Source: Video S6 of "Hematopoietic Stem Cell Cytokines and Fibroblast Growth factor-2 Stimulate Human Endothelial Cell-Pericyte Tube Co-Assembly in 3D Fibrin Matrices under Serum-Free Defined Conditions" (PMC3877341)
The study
The authors culture human umbilical vein endothelial cells together with human brain vascular pericytes in 3D fibrin gels, in serum-free medium of defined composition, and test which growth factors and integrins matter for the behaviour of the two cell types.

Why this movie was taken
It belongs to the version of the assay in which the two cell types start apart. Pericytes (mCherry, red) were mixed into the fibrin with added hematopoietic stem cell cytokines and FGF-2. Endothelial cells (membrane-targeted AcGFP, green), pre-treated overnight with VEGF and FGF-2, were seeded on the surface of the gel. Single panel, red and green overlaid, filmed by time-lapse on an inverted fluorescence microscope, so out-of-focus light is included. The movie covers 24 to 48 h of culture and plays at 8 frames/s; many frames in the file are repeats. Frame interval and scale are not given for this movie, and no clock is printed.

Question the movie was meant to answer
How do the endothelial cells and the pericytes change in shape and position over this period, and is there any spatial relation between them?

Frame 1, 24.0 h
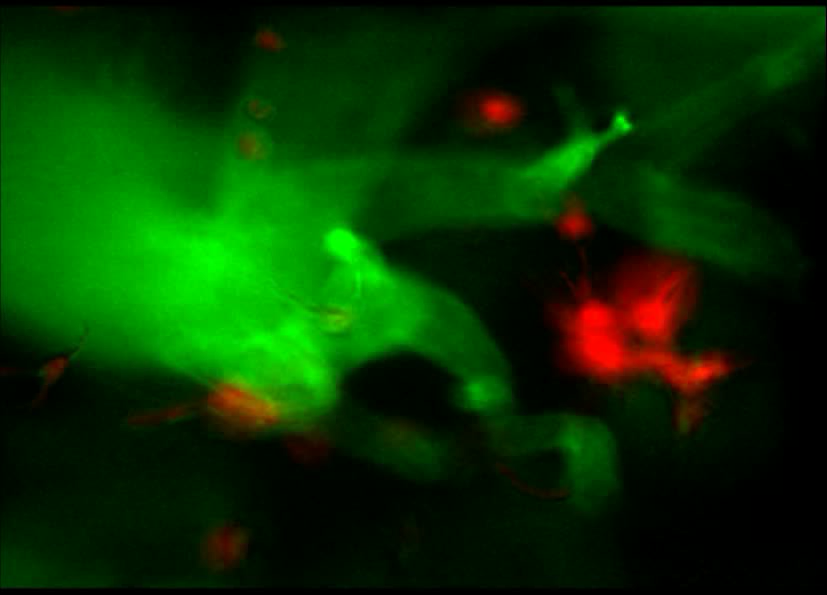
Two cell types that build a capillary wall start this assay apart: pericytes (mCherry) are embedded in the fibrin, and endothelial cells (membrane AcGFP), primed with VEGF and FGF-2, are seeded on its surface. In other work, endothelial sprouts are led by tip cells that degrade and pull on matrix while the cells behind form a lumen. Endothelial PDGF-BB, PDGF-DD and endothelin-1 then stimulate pericyte invasion, with HB-EGF and TGFβ1 supporting recruitment to the outer tube wall, where both cells help lay down basement membrane (PMC9441561). The movie tests whether cells that begin separate find each other, with stem cell cytokines and FGF-2 supplied in the gel.

By 24 h the endothelial cells have already organised into broad, connected cords or tubes: a thick mass gives rise to a curved branch bordering a cell-free patch of fibrin, and a slimmer process ends in a bright, knobbed tip, probably a leading sprout. The wide bands suggest lumens, but out-of-focus membrane signal cannot prove them. Pericytes are mostly still separate, either rounded or sending thin processes into the matrix, with one large clump lying off the tubes and one slender pericyte, or long process, curving near a bent tube. A few overlap the endothelial mass or lie along its edge; these could be early contacts, or cells at different depths, since this is a projection-like view.

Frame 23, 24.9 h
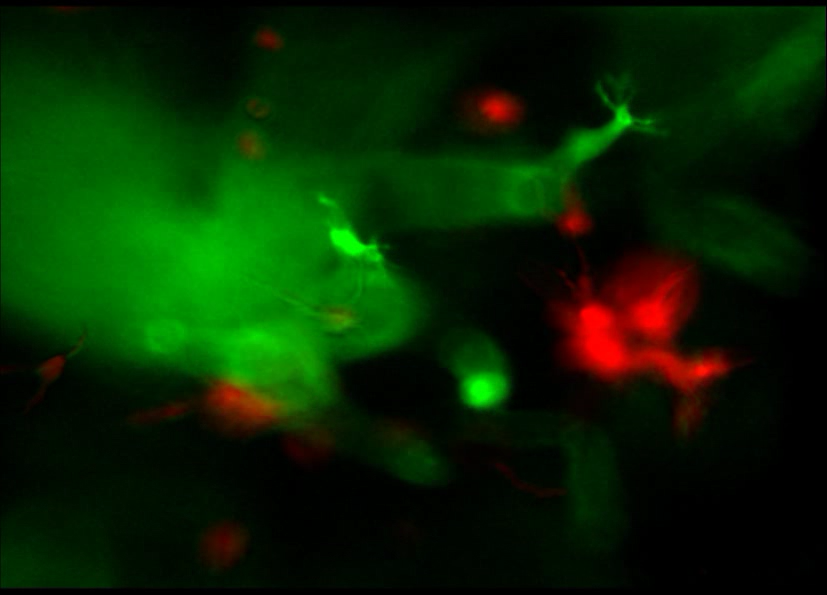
The endothelial cells are now actively probing the fibrin. The knobbed process opens into a spray of branched, filopodia-like extensions while its cell body hardly advances, which supports the earlier reading of a tip cell. A second bright cell, over the main mass, changes from a compact blob to one with fine processes at both ends. VEGF priming and FGF-2 probably favour this behaviour through Rac/Cdc42-driven actin assembly and integrin grip on fibrin. Behind the first tip, the wide band ends in a curved outline, consistent with a blunt tube end, though a lumen is still not proven.

The curved branch seems less stable: from about 24.4 h its middle fades, leaving a rounded stub on the mass and a separate, brightening round end. It may have thinned and broken with both ends recoiling, but a shift in depth could also hide the link and bring a growing tip into focus.

Pericytes barely move, so nothing yet shows recruitment to the tubes.

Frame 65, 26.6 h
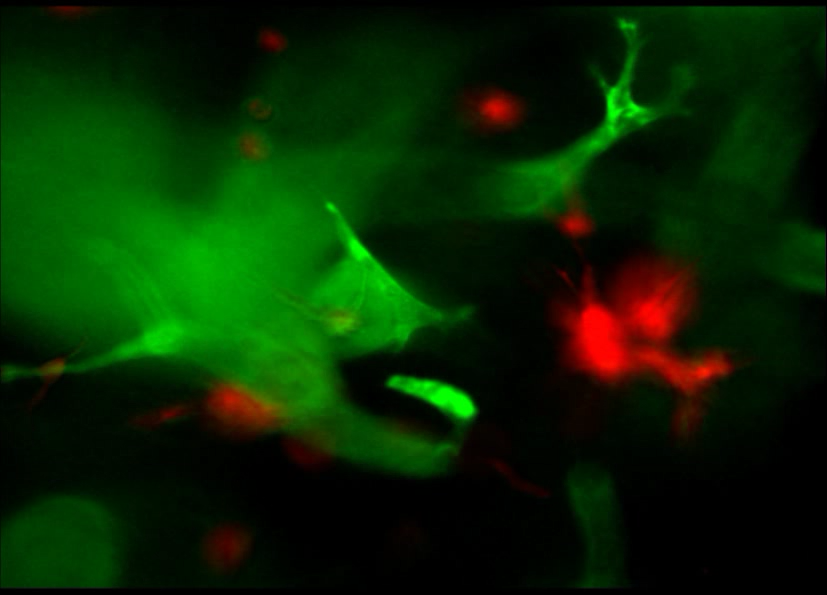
The endothelial cells now turn probing into elongation, and they do most of the travelling while most pericytes stay in place. The leading tip cell resolves its filopodial spray into a few thick branches, one much longer, and the blunt band behind tapers into it, probably as actomyosin pulls on anchored fibrin. Another cell stretches along the rounded tube end, making it angular and taut; its rear process lengthens until about 26.2 h, ending close to a small, dim pericyte, then shortens as the front pushes beyond the edge, as in polarised migration.

From about 25.2 h a new sprout leaves the mass, meets a spindly pericyte by 25.5 h, pulls back slightly, and passes it by about 26.0 h. Contact is plausible, but overlap at different depths remains possible. Here the endothelial cell came to the pericyte, so this is not recruitment. The slender pericyte near the bent tube, by contrast, has begun to drift toward the lower branch.

The bright round end now looks more like a separate cell than a tube tip: it rounds up, sends out two processes, then elongates, with a thin link to the lower branch. Elsewhere a bent tube loses its upper arm and withdraws, so the network is still being remodelled.

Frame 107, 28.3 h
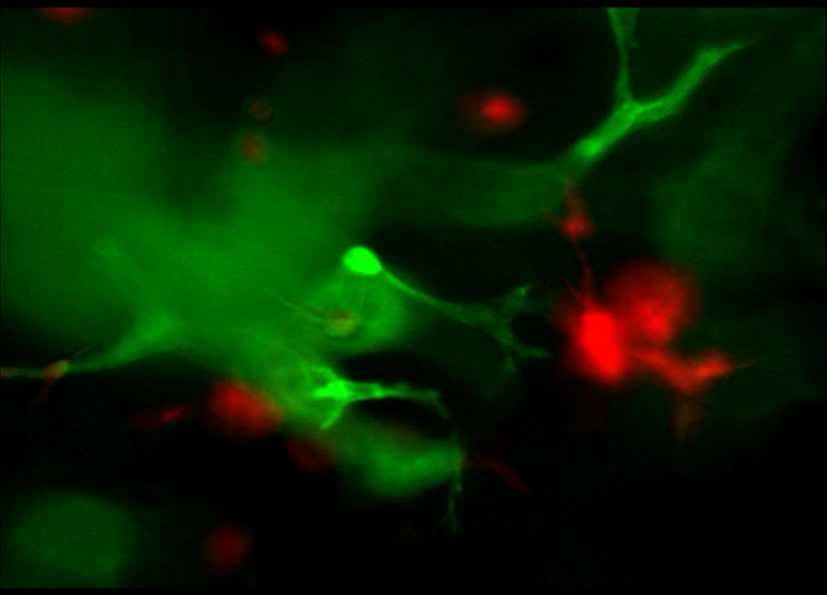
Endothelial cells at several sites now change from stretching to whole-cell migration, pulling their rears forward after their fronts. The cell on the rounded tube end withdraws its rear process by about 27.2 h, forks at the front, thins, then gathers into a bright rear knob by 28.3 h, probably through rear actomyosin contraction as adhesions to fibrin release. Its forked front nears the pericyte clump without clear contact. The leading tip cell extends two long branches and by 28.3 h draws its body forward, leaving a faint blunt band behind, perhaps a tube or a matrix tunnel.

The separate bright cell reaches the main mass by 27.2 h, shifts its body there and fans out, keeping a long trailing process; it bridges the gap, though junction formation is unproven. Two rounded endothelial bodies appear nearby, the lower one from about 26.9 h and the upper from 27.2 h, then spread by 28.1 h; division or transient contraction could explain them.

The blunt tube below withdraws from view by 28.0 h. Most pericytes scarcely move, but the slender one keeps shifting toward the lower branch, so approach is mainly, not wholly, endothelial-driven.

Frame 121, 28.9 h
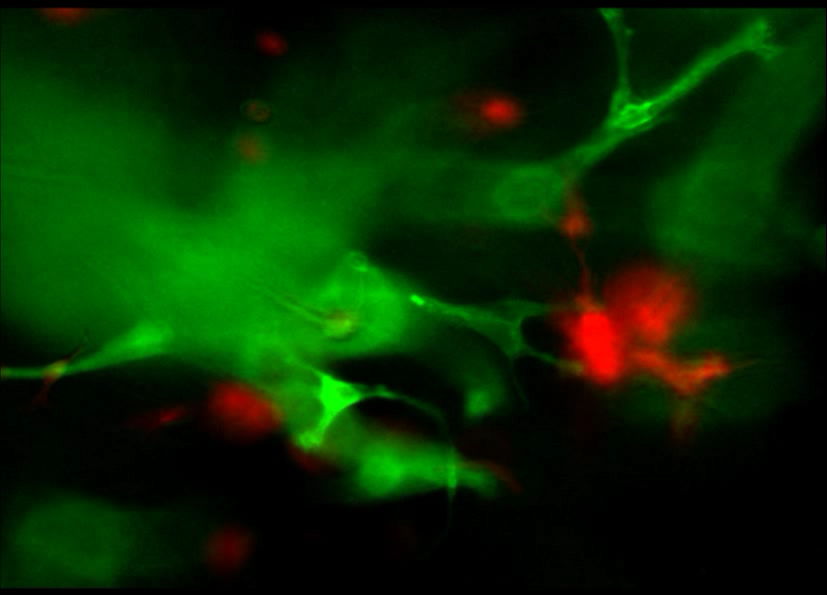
The endothelial cells now complete their rear release and reach out to the pericytes, which still hardly move. The cell on the rounded tube end steadily empties its rear knob from 28.3 to 28.7 h, then frees it by 28.8 h. A small membrane remnant stays at the old anchor, as expected when contractility outpaces adhesion release. Its front arms now meet the edge of the pericyte clump, the clearest possible contact so far, though depth is unresolved.

The bridging cell gathers into a triangular body, thins its long process and thickens a short arm toward a dim pericyte. The sprout along the spindly pericyte loses its rear arms and rounds its base. The leading tip cell extends further, with a spread front.

A round outline behind that tip cell, a blunt bulb below the tube end and a lower-tube extension along a pericyte process appear almost together by 28.8 h; advancing tubes or a focus shift could explain them. The blunt tube's earlier "withdrawal" may therefore have been partly a depth change.

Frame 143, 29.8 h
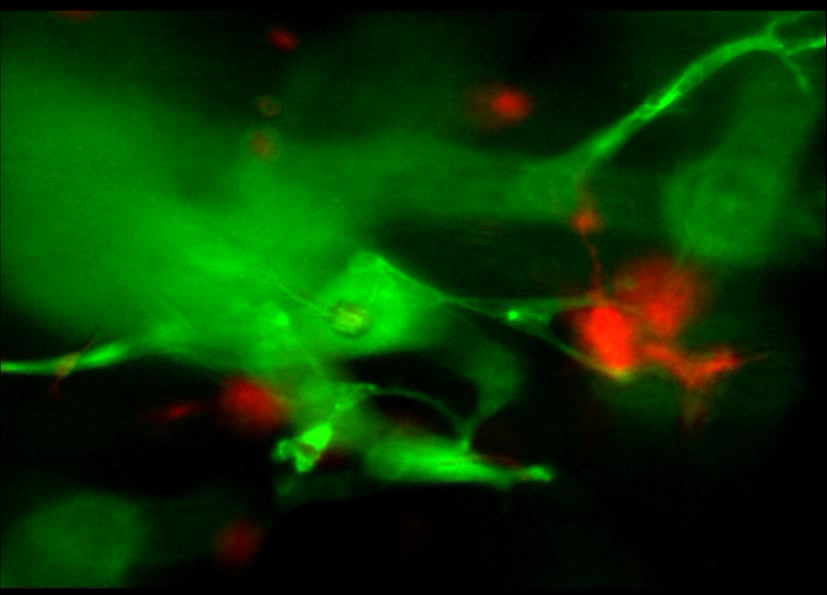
The endothelial cells now commit to one direction each, dropping side branches while their bodies follow the chosen front. The leading tip cell loses its second long branch between about 29.3 and 29.6 h, straightens, moves its body forward and forks again at the front, probably as contractility pulls weaker fibrin adhesions free.

The cell at the pericyte clump draws its rear knob forward, and its lower arm holds at the clump edge. From about 29.3 h the rounded tube end sends a fine process along the same line, reaching that cell's rear. It may be following a matrix track or forming a junction.

The triangular bridging cell holds its shape until 29.3 h, then by 29.5 h snaps into a compact block and moves toward the dim pericyte with a ruffled front, leaving a thin arc behind.

The lower tube extends along the pericyte process, and the blunt bulb tapers onto that tube by 29.8 h, perhaps an early anastomosis. Pericytes remain nearly still.

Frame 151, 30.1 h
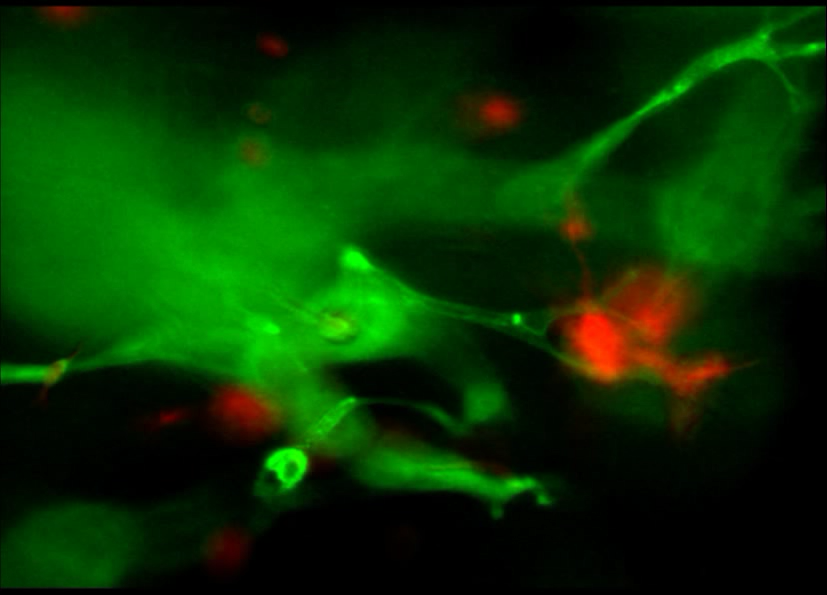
The endothelial cells keep translocating, and one possible tube connection fails. The blunt bulb that tapered onto the lower tube lets go between 29.9 and 30.0 h and rounds up, while the thin arc at the same point also comes free and ends in a small knob. This quick release suggests a tensed, temporary adhesion, so my suggested early anastomosis now looks unlikely. The lower tube's tip forks into two short processes, probably new probing.

The bridging cell pulls away from its rear, stretching its link to a faint thread and leaving a membrane-rich segment on the arc. Its ruffled front rounds into a bright ring with a dark centre; this could be a large vacuole, or simply surface membrane around the cell body, so it does not prove a lumen.

The sprout's body slides past the spindly pericyte, which stays put. The leading tip cell shifts its membrane forward and thins behind. At the pericyte clump, the endothelial cell's upper arm fades while the lower one holds. The slender pericyte lies nearer the lower tube than at 24 h; the other pericytes show no recruitment.

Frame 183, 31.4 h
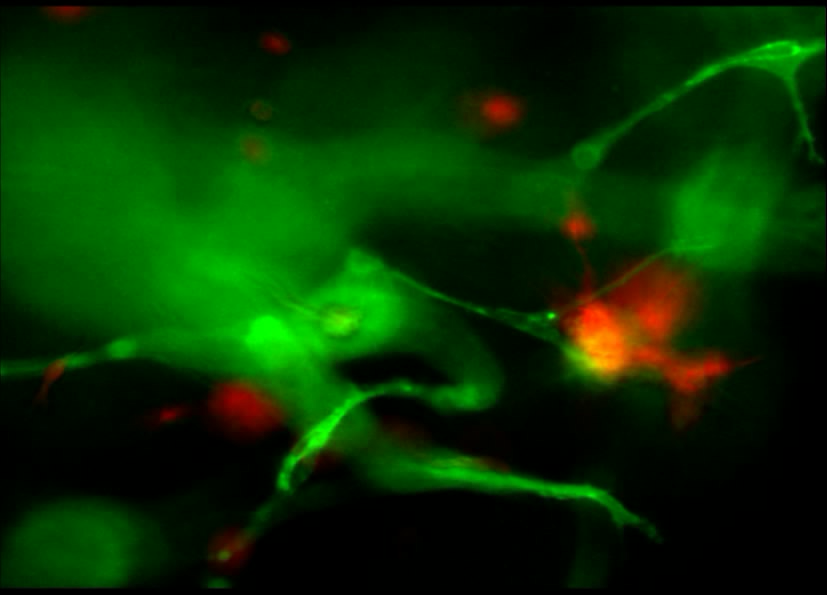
The endothelial cells now overlap the pericyte clump more broadly, and the clump itself barely moves. Endothelial signal over the nearest pericyte roughly doubles between 30.3 and 31.4 h until the two markers overlap strongly. It is broad, blurred and spills past the clump edge, so an out-of-focus endothelial body at another depth is as likely as adhesion or wrapping by the arm. A fine process, probably continuing the cell's upper arm, crosses the clump from about 30.3 h and reaches the broad structure beyond it by 31.0 h.

The bridging cell abandons its rounded state: the ring sprouts short processes at 30.3 h, opens by 30.5 h, and the body elongates and shifts back along the arc. That argues against a stable vacuole and corrects my reading of committed forward migration. A faint front process still reaches the dim pericyte, while the arc thickens and rejoins the blunt bulb by 31.4 h, so anastomosis is possible again.

The lower tube drops one fork and extends the other steadily. The slender pericyte now lies along its flank, having slid more than half its own length since 24 h. The leading tip cell abruptly frees its rear between 31.2 and 31.4 h, leaving a rounded end, probably by contractile adhesion release.

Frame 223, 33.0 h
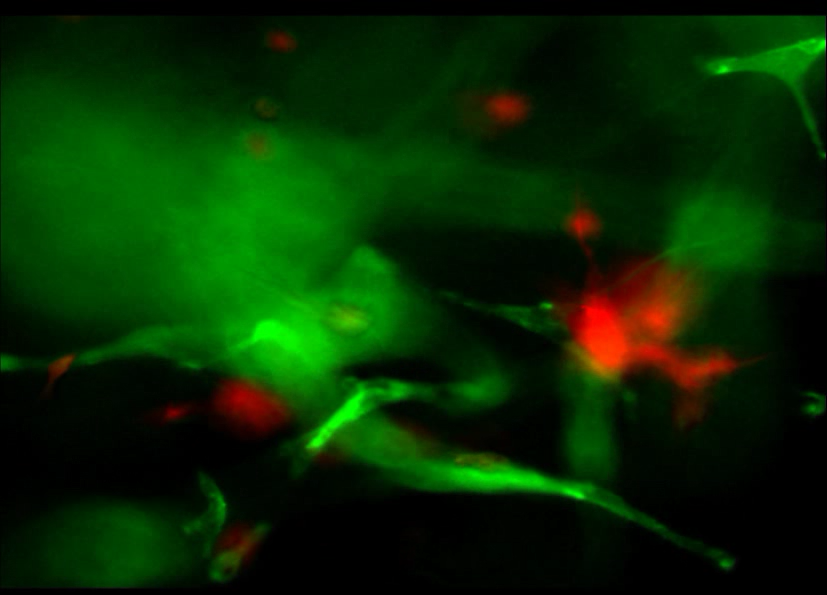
The endothelial cells now let go of several long links, and pericyte contact proves reversible. At the clump, the strong marker overlap peaks near 31.8 h and is largely gone by 32.8 h, while a broad, blurred endothelial band beside it becomes clearer; a tube at another depth would explain both, so my wrapping reading is weakened. That cell's rear parts from the rounded tube end by about 31.7 h and gathers into a knob, but reaches back to the tube by 32.3 h. At 32.5 h this link snaps, leaving a rounded knob on the tube end, and faintly re-extends by 33.0 h, so the same path is probed again and again.

The bridging cell's forward arm thins to a thread by 32.0 h and parts by 32.8 h, probably under opposing traction. The piece left near the dim pericyte keeps reshaping, so it may be a living fragment or a second cell. Another ring-outlined endothelial body sits just below that pericyte from about 31.5 h and stretches over it by 32.9 h. The bridging body compacts while its link to the bulb thins, again arguing against anastomosis.

The leading tip cell reels in its rear steadily, briefly leaving a faint ring. The lower tube elongates persistently, with a pericyte along its flank. A new endothelial cell enters the field beyond the clump at 32.6 h. Most pericytes barely move.

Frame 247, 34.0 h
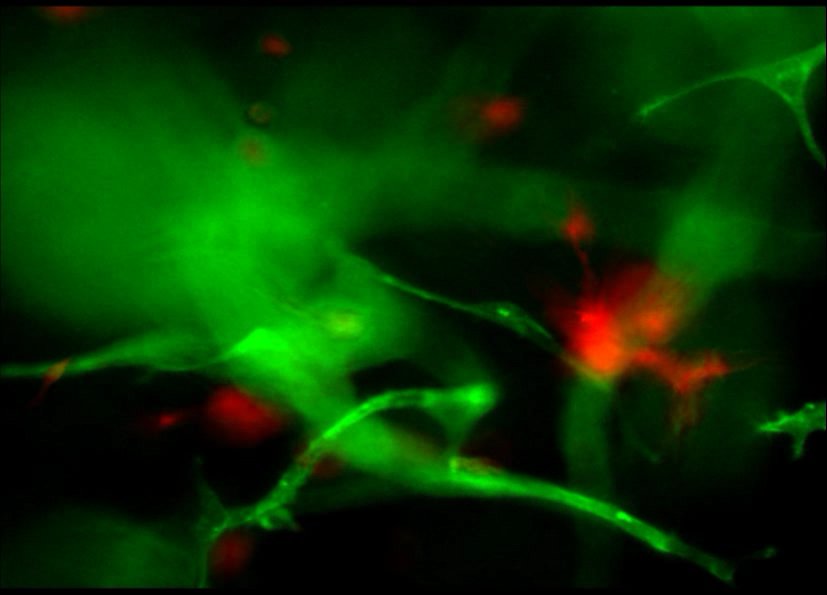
The endothelial cells now rebuild links they had just lost. The bridging cell sends a knobbed process back toward the dim pericyte by 33.2 h. The ring-outlined body stretched over that pericyte meets the process at 33.2–33.4 h, leaves the pericyte by 33.5 h and compacts at the process tip. By 34.0 h they form a thick continuous arm, which also joins the branched piece on the pericyte's other side. Separate living neighbours explain this best, though an unseen thread could have kept a fragment attached. The same path was reused, perhaps a track in proteolysed or aligned fibrin.

At the other end, the link to the blunt bulb thickens, and from 33.8 h the bulb sends a branch to the lower tube, touching down beside the flanking pericyte by 34.0 h. Anastomosis, which I had argued against, is plausible again, though fused lumens are unproven.

The cell at the clump restores its rear link to the rounded tube end by 33.4 h, then shifts its body back along it, keeping a fine process at the pericytes. The leading tip cell re-extends a long rear process. The lower tube's distal part widens as its tip forks. Most pericytes still barely move.

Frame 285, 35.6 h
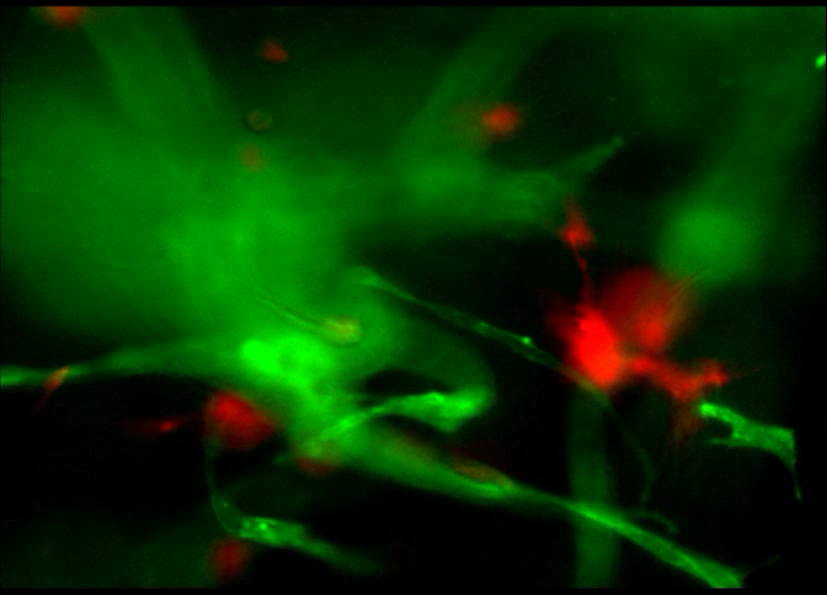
The endothelial cells now break the links they had just rebuilt, which points to repeated traction and release rather than stable fusion. The bridging arm thins to a thread by 34.7 h and parts by 35.3 h; its far piece, beside the dim pericyte, stays spread and elongates away on its own. That favours a separate neighbouring cell over a fragment. The branched piece beside it sends a fine arm up to the larger pericyte at the edge of the mass by 34.9 h. The blunt bulb's branch overshoots the lower tube at 34.5 h, thins, and is gone by 35.6 h, so it probably crossed over the tube, and anastomosis again looks unlikely.

The endothelial cell that had entered beyond the clump crawls inward, forks at its front, and by 35.6 h nearly touches the clump's outer arm while its rear tapers. Chemoattraction is possible, but so is chance. The cell at the clump lengthens its fine process past the pericytes toward the lower tube. The leading tip cell leaves the field by about 34.7 h; where it set out, the wide band shows a blunt end by 35.0 h, then a pointed sprout near the small pericyte. Pericyte bodies still barely move.

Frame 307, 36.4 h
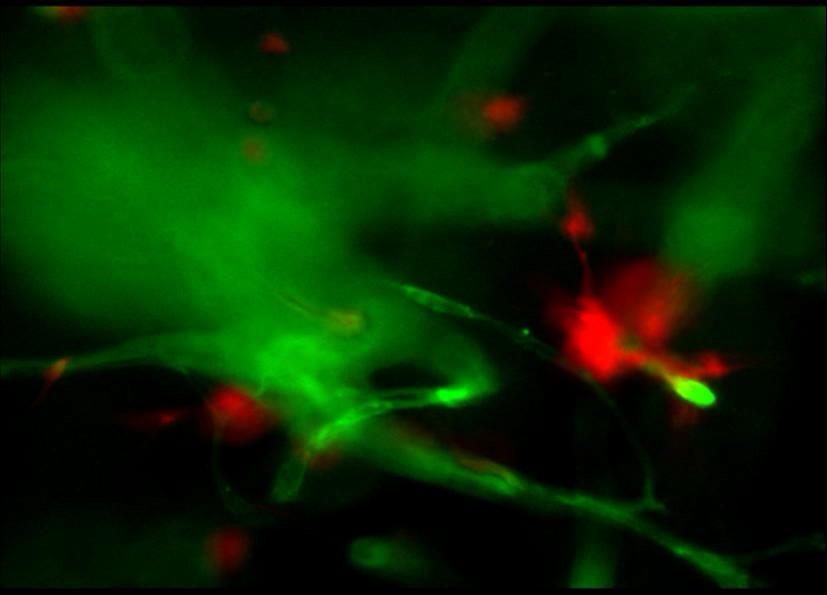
The endothelial cells again release their rears and move along paths they have already probed, while pericyte bodies stay nearly still. The incoming cell puts its front over the clump's outer arm by 35.8–36.0 h and reels in its rear. It then rounds abruptly into a bright, smooth oval by 36.4 h, with marker overlap along its front. Adhesion followed by contraction is plausible; mitotic rounding or early death could look the same.

The cell at the clump frees its rear from the rounded tube end at about 36.0–36.2 h and gathers its body forward. A bright membrane dot that had travelled with this cell now stays in one place while the cell slides by, so it has probably been shed. The cell's fine process past the pericytes ends in a splayed foot at the lower tube, a possible new contact.

The bridging cell shifts membrane along the arc and pushes a broad, blunt front past a second dim pericyte at the lower tube's base, toward the first. Its parallel edges could be a flattened cell or a hollow one. The neighbouring cell pulls free, compacts and travels away, confirming it as separate. The upper sprout lengthens beyond the small pericyte rather than stopping at it.

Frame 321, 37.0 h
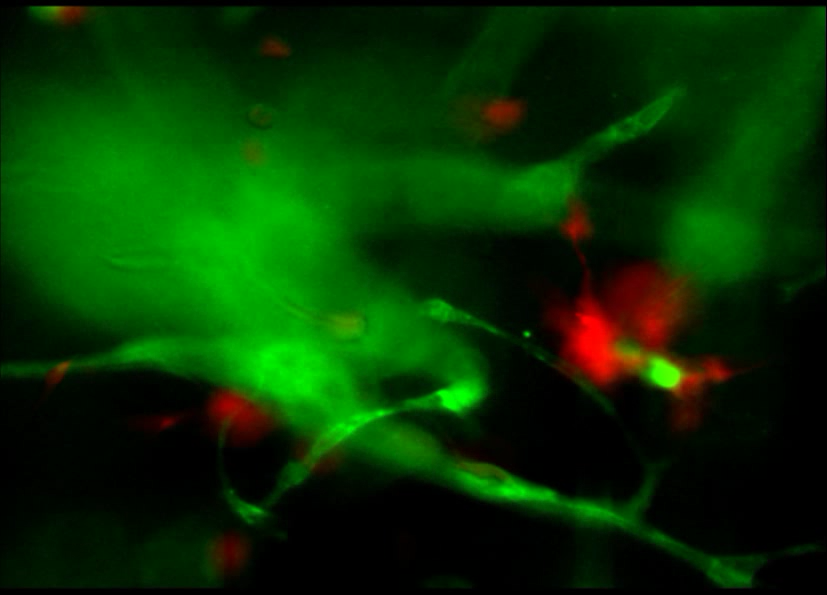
The endothelial cells now move their bodies into processes they had already anchored, and pericyte contact does not stop them. The rounded cell on the clump's outer arm slides inward toward the pericytes, fastest after about 36.8 h, and turns from oval to blocky. It stays bright and undivided, so contractile migration now looks likelier than mitotic rounding or death.

The cell at the clump rounds its rear into a knob and draws it slightly forward. The foot of its fine process becomes a thick branch joined to the lower tube by 36.7 h and broadens at the base. The tube may be sprouting along the process, so a lasting connection is possible, though a shared lumen is unproven.

The bridging cell's broad front collapses to a point by 36.7 h, arguing against a stable hollow tube. It meets a thin endothelial arc beside the dim pericyte, where membrane then gathers.

The upper sprout probes sideways, then fills its distal process with membrane by 37.0 h. Pericytes remain nearly still.

